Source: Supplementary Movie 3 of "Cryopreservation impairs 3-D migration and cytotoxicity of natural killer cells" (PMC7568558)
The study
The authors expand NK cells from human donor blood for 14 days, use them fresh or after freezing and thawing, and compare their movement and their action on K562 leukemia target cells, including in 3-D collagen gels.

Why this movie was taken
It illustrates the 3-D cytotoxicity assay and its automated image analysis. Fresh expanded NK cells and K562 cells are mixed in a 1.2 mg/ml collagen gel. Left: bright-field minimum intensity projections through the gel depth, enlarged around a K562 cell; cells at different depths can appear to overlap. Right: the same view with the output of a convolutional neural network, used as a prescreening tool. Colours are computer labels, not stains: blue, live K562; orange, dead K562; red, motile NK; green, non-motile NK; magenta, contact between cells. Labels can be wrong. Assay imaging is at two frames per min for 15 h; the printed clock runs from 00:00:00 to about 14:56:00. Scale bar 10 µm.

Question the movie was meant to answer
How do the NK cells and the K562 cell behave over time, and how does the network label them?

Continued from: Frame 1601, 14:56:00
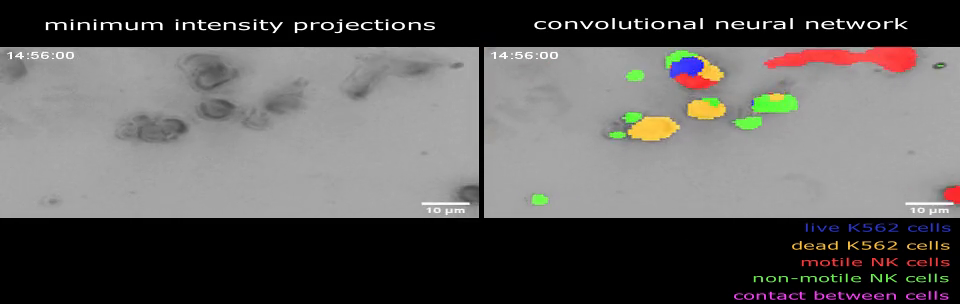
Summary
NK cells must crawl through collagen, touch a target, arrest and deliver a lytic signal; search and killing are separate steps. Here, NK cells touched or neared the K562 cell in at least nine labelled bouts between 00:08 and 07:34, the longest about six to eight minutes, and the target stayed smooth and round, about 15-16 µm across. At 08:34-08:46 the pattern changed: one NK cell crawled in and stopped 1-3 µm from the target's border, and another reached its left side. From 08:48 the border was disturbed, with a pale, rounded body on it until about 09:26, either a held NK cell or an early bleb. The target shrank at 09:36, blebbed on several sides by 09:38, and by about 10:04 was in pieces. This fits caspase-driven actomyosin contraction or perforin damage, neither visible. NK attack is the likely trigger, but the lethal hit was not seen. From 10:46 the remains mostly kept their places and decayed. Crawling NK cells kept crossing them until 14:56; isolated NK cells in the first 8.5 hours moved at a median of about 5 and up to about 12 µm/min. The NK cell that arrested before the collapse never left, and grew paler.

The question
Mostly answered. NK cells migrate throughout; the K562 cell survives brief visits, then dies about 50 minutes after NK cells stop beside it (08:46, 09:36, 10:04). Death is well supported by irreversible loss of form, but killing by a particular NK cell is not shown. The network labels the intact target live and crawling NK cells motile accurately, once its panel's constant lag of one two-minute step is allowed for. Its contact label marks real touches but also gaps of 2-3 µm. After collapse it is unreliable: the upper mass is mainly dead K562 at 10:46, mostly live at 11:28, motile NK at 13:34 (when an NK cell lay over it), and a mixture at 14:56. The arrested NK cell is often called dead K562. Small specks and empty gel are repeatedly called non-motile NK. That suits prescreening, with human review of outcomes and contacts.

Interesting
1. Brief touches fail, and death follows prolonged engagement. Activated NK cells stay conjugated for about an hour on average (PMC3945532), close to the 50 minutes here. Sublethal hits could also add up, but in T cell work on solid-tumour cells they must come less than about 50 minutes apart (PMC8410835), and more than an hour separates the 07:34 and 08:46 visits. Timing: confident; cause: low to moderate. A granzyme or caspase reporter in K562 cells, with calcium imaging for perforin pores, would show which encounter counted.

2. The four main masses at 10:46 cover about twice the original target's area, and about one and a half times without the arrested NK cell. Flattening, swelling or a hidden NK cell could explain the excess. That cell's failure to detach may mean that it died or lost its exit signal. Its NK origin is confident; its fate is a guess. Differently dyed NK and K562 cells plus a death dye would settle both.

3. Newly arriving NK cells cross the remains and move on, in about six minutes for two followed step by step. Dead material may lack stop signals, sparing NK cells for further search, although depth overlap could mimic contact. Low to moderate confidence. Dwell times on live and dead K562 cells could be compared in labelled 3-D imaging, with LFA-1 blocked.

